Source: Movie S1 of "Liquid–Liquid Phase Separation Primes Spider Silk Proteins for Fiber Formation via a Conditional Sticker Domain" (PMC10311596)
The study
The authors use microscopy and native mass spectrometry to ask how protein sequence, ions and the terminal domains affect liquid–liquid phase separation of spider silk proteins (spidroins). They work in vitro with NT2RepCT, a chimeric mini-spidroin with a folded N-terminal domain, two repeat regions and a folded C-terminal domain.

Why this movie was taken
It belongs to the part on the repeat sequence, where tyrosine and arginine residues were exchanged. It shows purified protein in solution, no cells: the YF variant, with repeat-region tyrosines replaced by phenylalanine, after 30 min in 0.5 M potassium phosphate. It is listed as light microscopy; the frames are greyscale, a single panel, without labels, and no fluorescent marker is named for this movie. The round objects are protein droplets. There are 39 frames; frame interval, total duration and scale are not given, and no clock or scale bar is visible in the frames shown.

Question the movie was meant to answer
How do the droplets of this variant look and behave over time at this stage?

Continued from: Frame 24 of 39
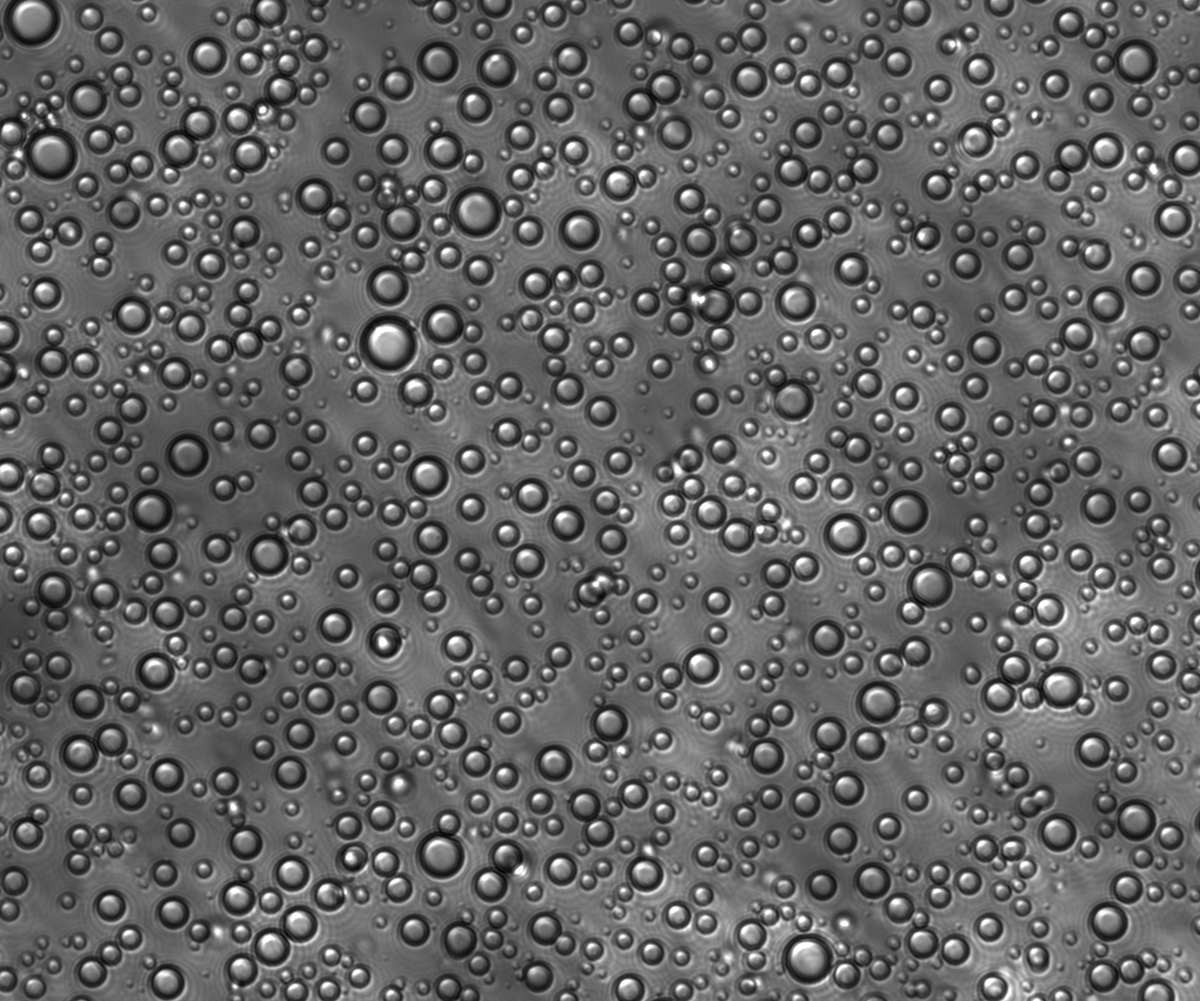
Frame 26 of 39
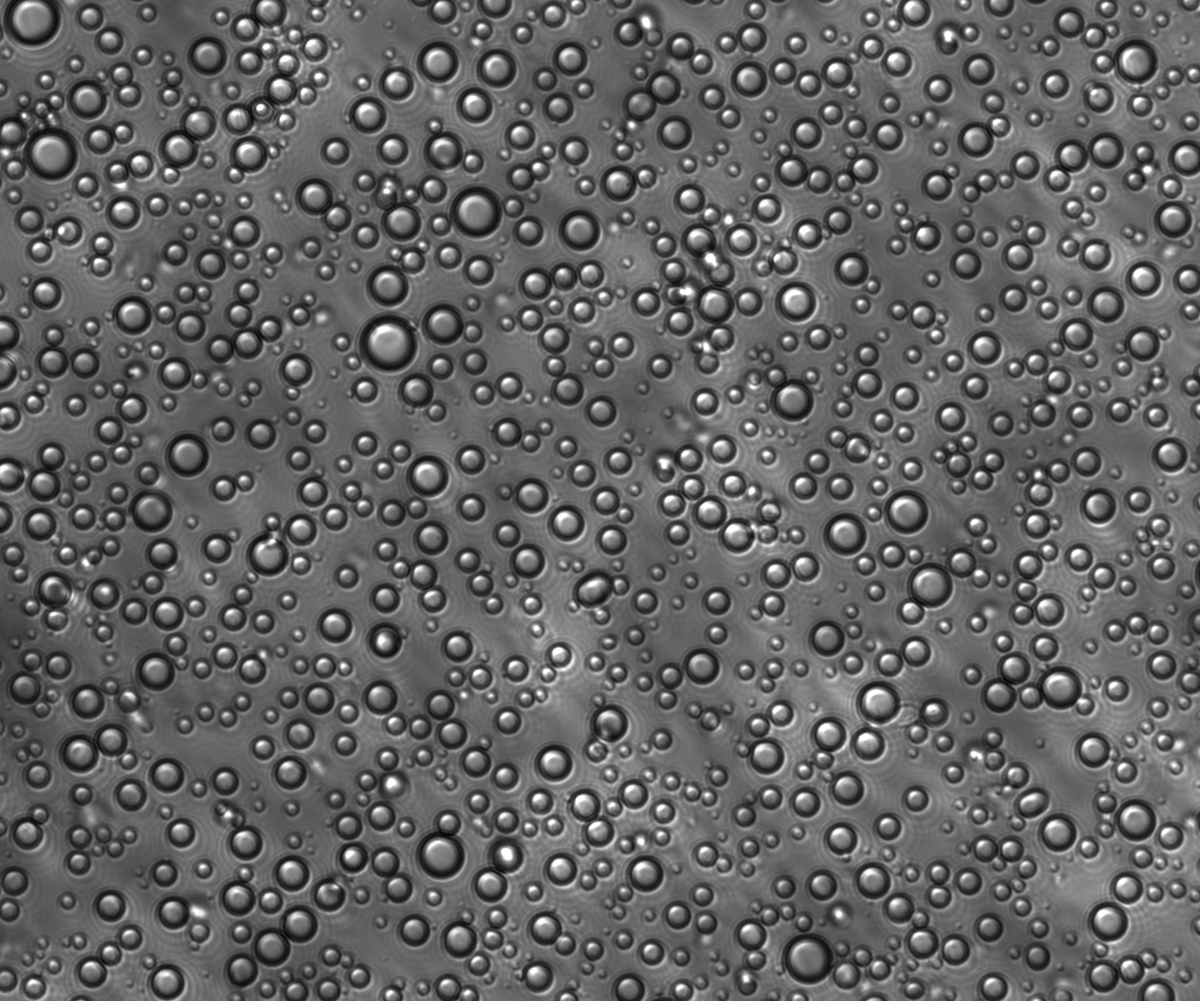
The YF droplets keep coalescing, and the clearest new merger forms near the centre of the field. Bright bodies from above have crowded against a settled droplet there; the group becomes a two-lobed body and then a smooth oval that stays in place. Drifting droplets have therefore probably joined the settled one, with surface tension now drawing the shared dense phase together.

Below the earlier large merger at lower right, a droplet and its recently arrived neighbour are now confirmed as a fusion: their two-lobed outline becomes a short rod and then a fuller oval without either half leaving. The tiny merged droplet beside that large merger is by now nearly round. Chain contacts therefore still rearrange readily without the repeat tyrosines' hydroxyls.

Other visitors remain ambiguous. The bright body left of centre still lies within its settled droplet's outline, and its mark is becoming smoother; a second one lower down lies over the middle of its host. Neither shows a neck. A mottled droplet at upper right clears without growing, so its visitor probably passed by. The faint strand and most unfused contacts persist.

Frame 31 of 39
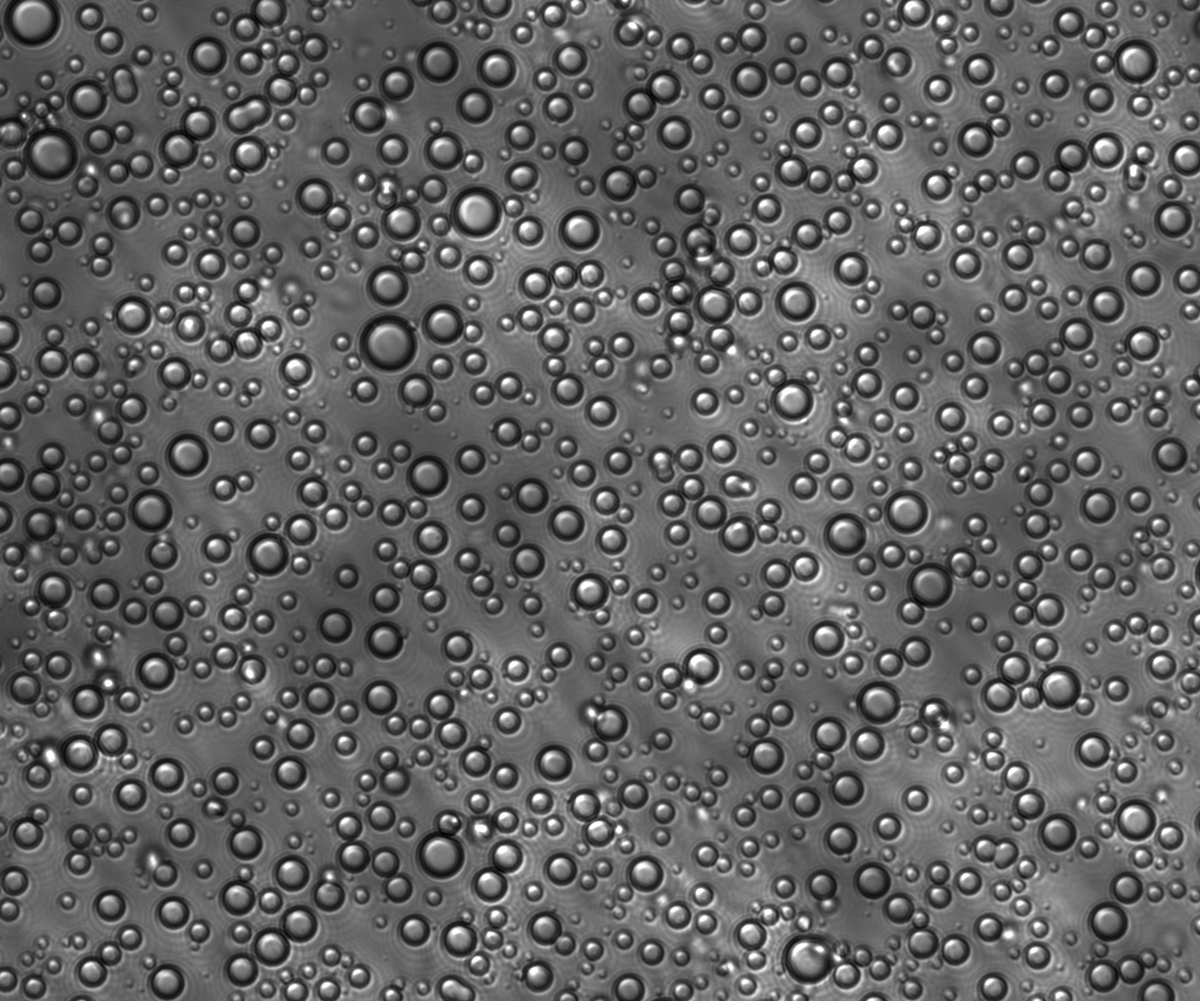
The YF droplets grow by taking in visitors from above as well as by merging with neighbours. The bright body left of centre has disappeared from its droplet, as has the one lower down, and both hosts are now roughly a tenth wider while undisturbed droplets of similar size have not changed. Both visitors have therefore probably been absorbed, adding about a third to the host's volume, so a body seen inside a settled droplet's outline can be the start of a fusion.

The dense phase also keeps flowing in the latest mergers. The oval near the field's centre becomes round within about three frame steps and stays in place, confirming a fusion. In the upper left, two touching droplets, one of which had only recently settled, now share an elongated, still waisted body, and a neighbouring pair forms a short rod. Farther right, another recent arrival that had sat against a settled droplet passes through dumbbell and oval to a round body. Such visitors can evidently wait in contact before the interface opens, probably while the film between them drains. Losing the repeat tyrosines' hydroxyls still causes no visible hardening. The faint strand still draws nothing together, and most settled contacts remain unfused.

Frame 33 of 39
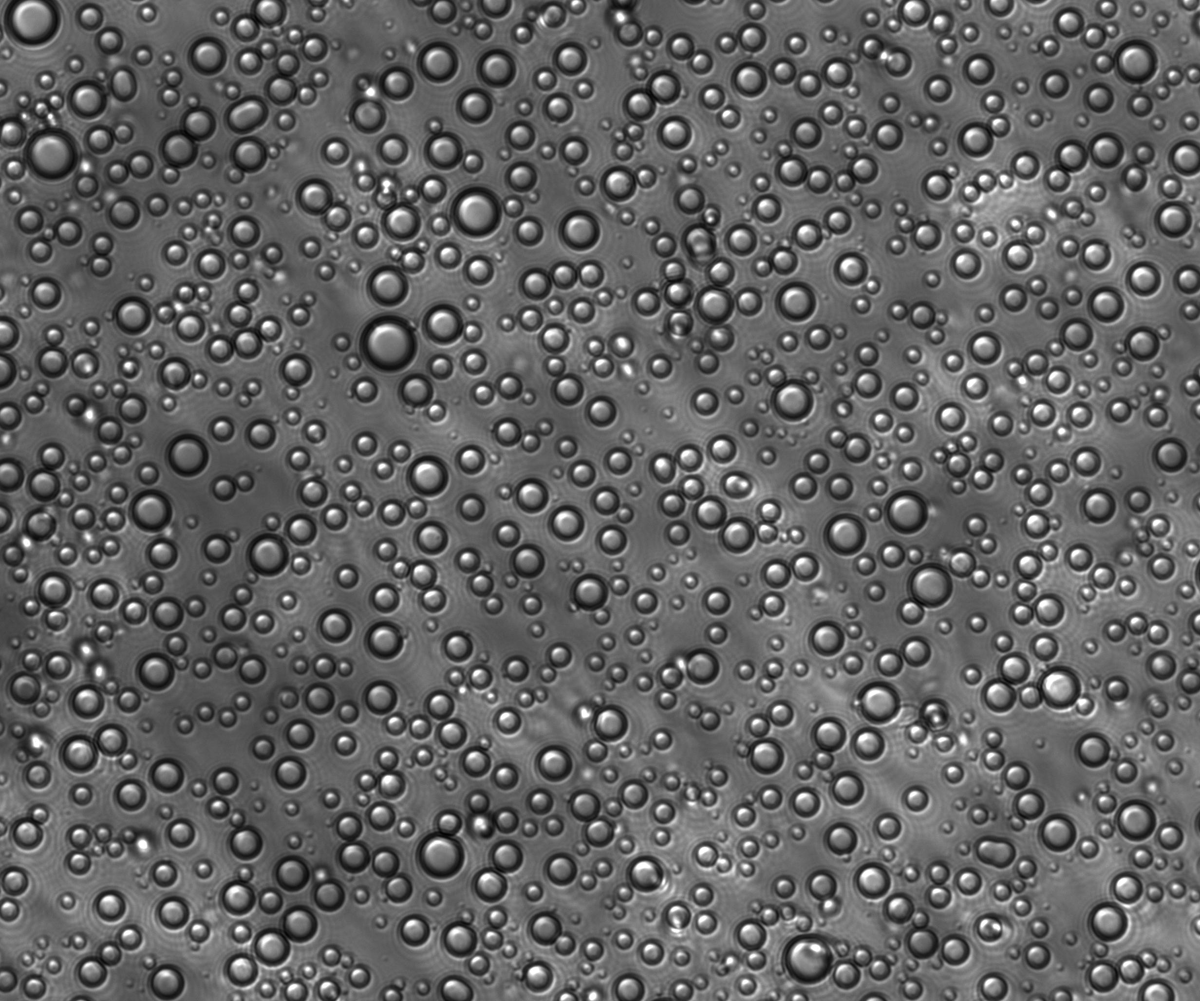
The two probable mergers in the upper left are now confirmed as fusions, and the YF dense phase is rounding in both. The waisted body becomes a smooth oval and the neighbouring short rod becomes a fuller one, with no lobe leaving. Surface tension is probably driving this flow, and even this late in the movie the chains' contacts still rearrange without the repeat tyrosines' hydroxyls.

New fusions follow. Toward the lower right, two droplets with separate outlines join into a peanut one frame step later, and by now its waist is shallower. Near the field's centre, two settled droplets that each have a bright arrival attached lose their waists and become ovals. Their necks therefore widen quickly once the interface opens, while most contacts around them remain closed.

At the upper right, a drifting droplet that had stayed against a settled one joins it in a bright elongated body, which is now a nearly round droplet wider than the original, so this too is probably a fusion. Several large droplets lose or shift their bright marks without visible growth, so much overhead traffic still passes by, although a large host would hardly widen on taking in a small visitor.

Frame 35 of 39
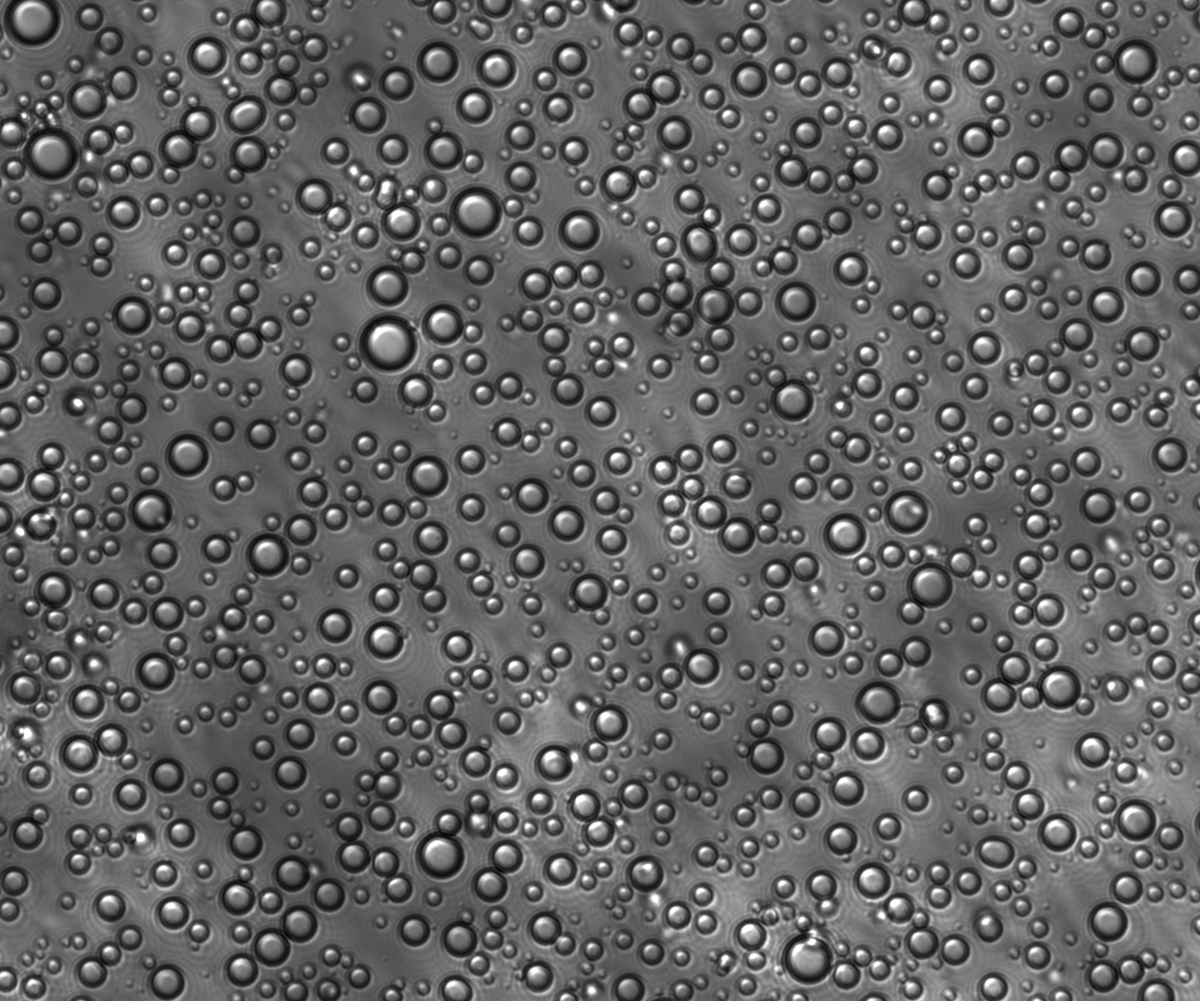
The YF dense phase keeps rounding its latest mergers, so it is still fluid near the end of the movie. The peanut toward the lower right loses its remaining waist within a frame step and is now a full oval, confirming a fusion. In the upper left, the former rod is nearly round while its larger neighbour is still a shortening oval. That order again fits surface tension working against viscosity, although the two may not have started together.

Visitors from above also finish merging. In the crowded cluster above the centre, a mottled body clears into an oval that is larger than the settled droplet beneath it had been, so it is probably a merger. Near the field's centre, a settled droplet with an elongated bright mark changes from an oval to a nearly round body about a tenth wider than before, and a neighbour that took in a bright arrival also becomes round. The fading mark therefore probably reports absorption rather than a visitor passing by. The faint strand still draws nothing together, and most settled contacts remain unfused, so opening the interface probably still limits coarsening.

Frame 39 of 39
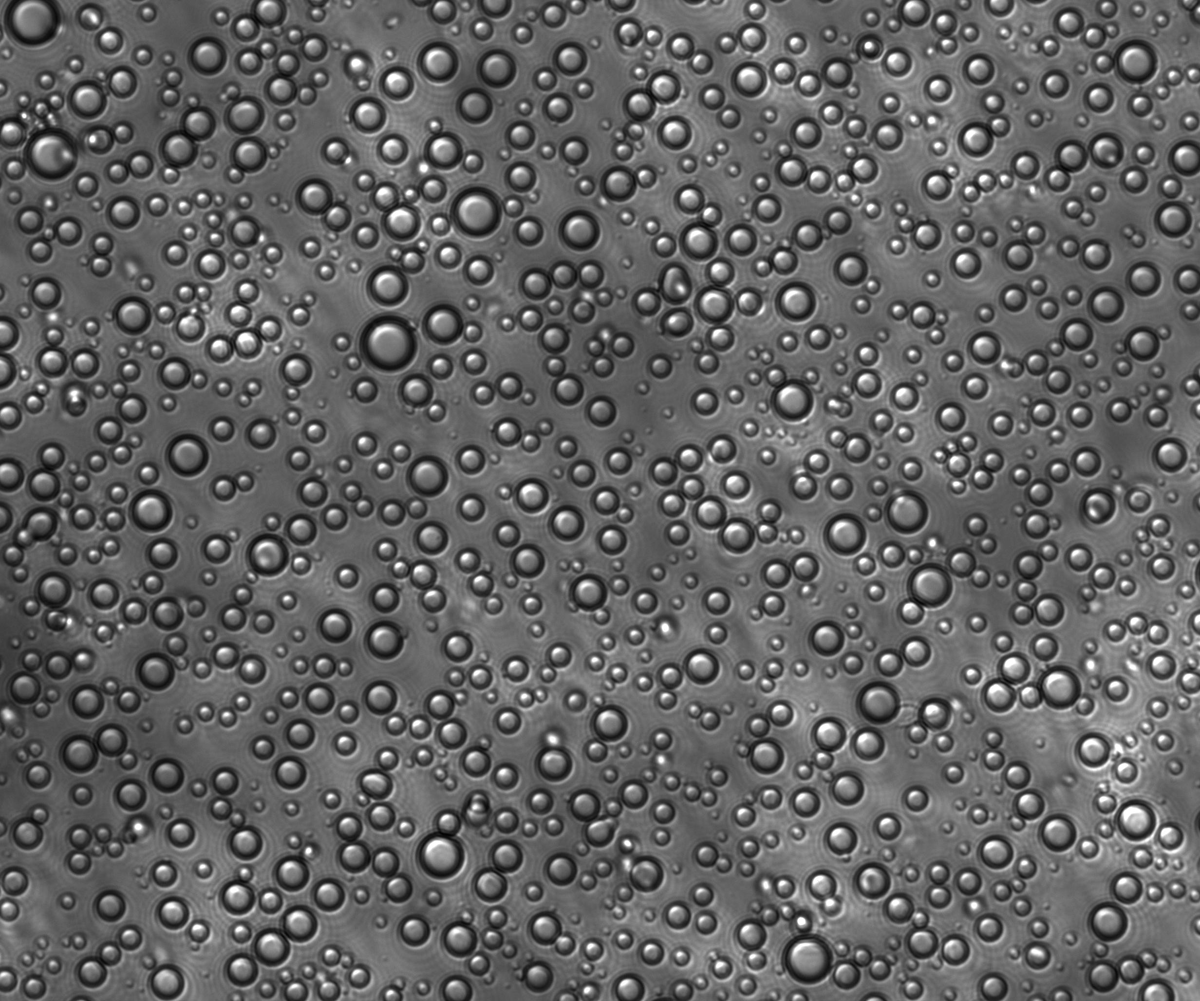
The YF droplets are still liquid in the last frames: fusions already under way approach completion, and others begin. The former peanut toward the lower right and the larger oval in the upper left become nearly round, while the oval above the centre becomes a clear, round droplet that stays in place. Just below it, two touching droplets form a peanut, then a pear whose waist disappears, so this crowded shape is a true fusion rather than overlap. Left of centre in the lower field, a settled droplet and a larger neighbour form a peanut and then one short oval, also a fusion.

The bright body beside the faint strand fades, and its host is now clearly wider than before the visitor arrived, so it has probably been absorbed; the strand itself draws nothing together. Most settled contacts stay closed. Over the movie, then, droplets lacking the repeat tyrosines' hydroxyls fuse with neighbours and with droplets arriving from above, and relax readily with no visible hardening; opening the interface probably limits coarsening. Without the unmodified protein for comparison, the movie cannot show how much the hydroxyl matters.

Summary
The YF mini-spidroin forms a dense, protein-rich liquid beside a dilute phase, probably because phosphate salts it out and weak contacts between chains hold it together. Times are frame numbers, as the interval is unknown. At frame 1 most droplets are round, settled and separate, while a lobed body sits at the field's corner; by frame 9 that body is nearly round. Fusions then occur one at a time, between touching neighbours or between settled droplets and blurred ones that a steady flow carries in from above. A large pair at lower right is waisted at frame 19, oval by 21 and nearly circular by 24; an oval near the centre at 26, which took in arriving droplets, becomes round within about three frames. New ovals and a pear-shaped body still appear at 39. Merged droplets round up as expected when surface tension drives a viscous liquid: in 19 mergers elongation decays with time constants of about 1–3 frames, tending to be longer in larger droplets. Most settled droplets never change, but of 110 settled droplets that were overlain and remained round, 29 widened by more than 5%, against 9 of 312 left undisturbed. Arrivals from above are therefore a main source of growth, though many pass by.

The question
The YF droplets look round, varied in size and mostly isolated or touching. They behave as liquids: they fuse and relax toward circles without leaving lobes. The corner body (frames 1–9), the lower-right pair (19–24), the central oval (26–31) and the peanut-shaped body (33–39) show this best. The movie therefore answers clearly that these droplets are still fluid 30 min after phosphate addition, with no visible hardening. From other work, fresh YF droplets in 0.5 M phosphate dissolve in hexanediol but gel after overnight incubation (PMC11258780), so this movie fits the liquid stage before gelling. It answers only partly how fluid they are, because without a time or length scale neither viscosity nor surface tension can be obtained. It cannot show what the tyrosine hydroxyl contributes, since unmodified protein is not shown.

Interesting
First, many droplets stay in contact without fusing, although fused ones relax readily, and some arrivals sit against a settled droplet for several frames before joining it. A dilute film, or a surface layer of charged terminal domains, may resist rupture. The observation is firm, though some contacts may only be apparent; the cause is a guess. Pushing pairs together with optical tweezers while varying salt or the N-terminal domain would test it.

Second, settled droplets that meet no partner keep their size: among 505 followed from start to end, the median diameter did not change, 40 widened by more than 6%, and only 5 narrowed by as much. Growth by net molecular transfer from small to large droplets therefore seems much slower than fusion. Fresh YF droplets do exchange protein rapidly with the dilute phase (PMC11258780), so exchange may be nearly balanced. I am moderately sure, given the unknown duration. Longer timed imaging with dilute-phase concentration measurements would test it.

Third, a faint strand beside a droplet at lower right persists without pulling its neighbours together. It could be an early fibre or aggregate, or merely debris; my confidence is low. Thioflavin T staining, polarised light and a protein-free control could distinguish these.

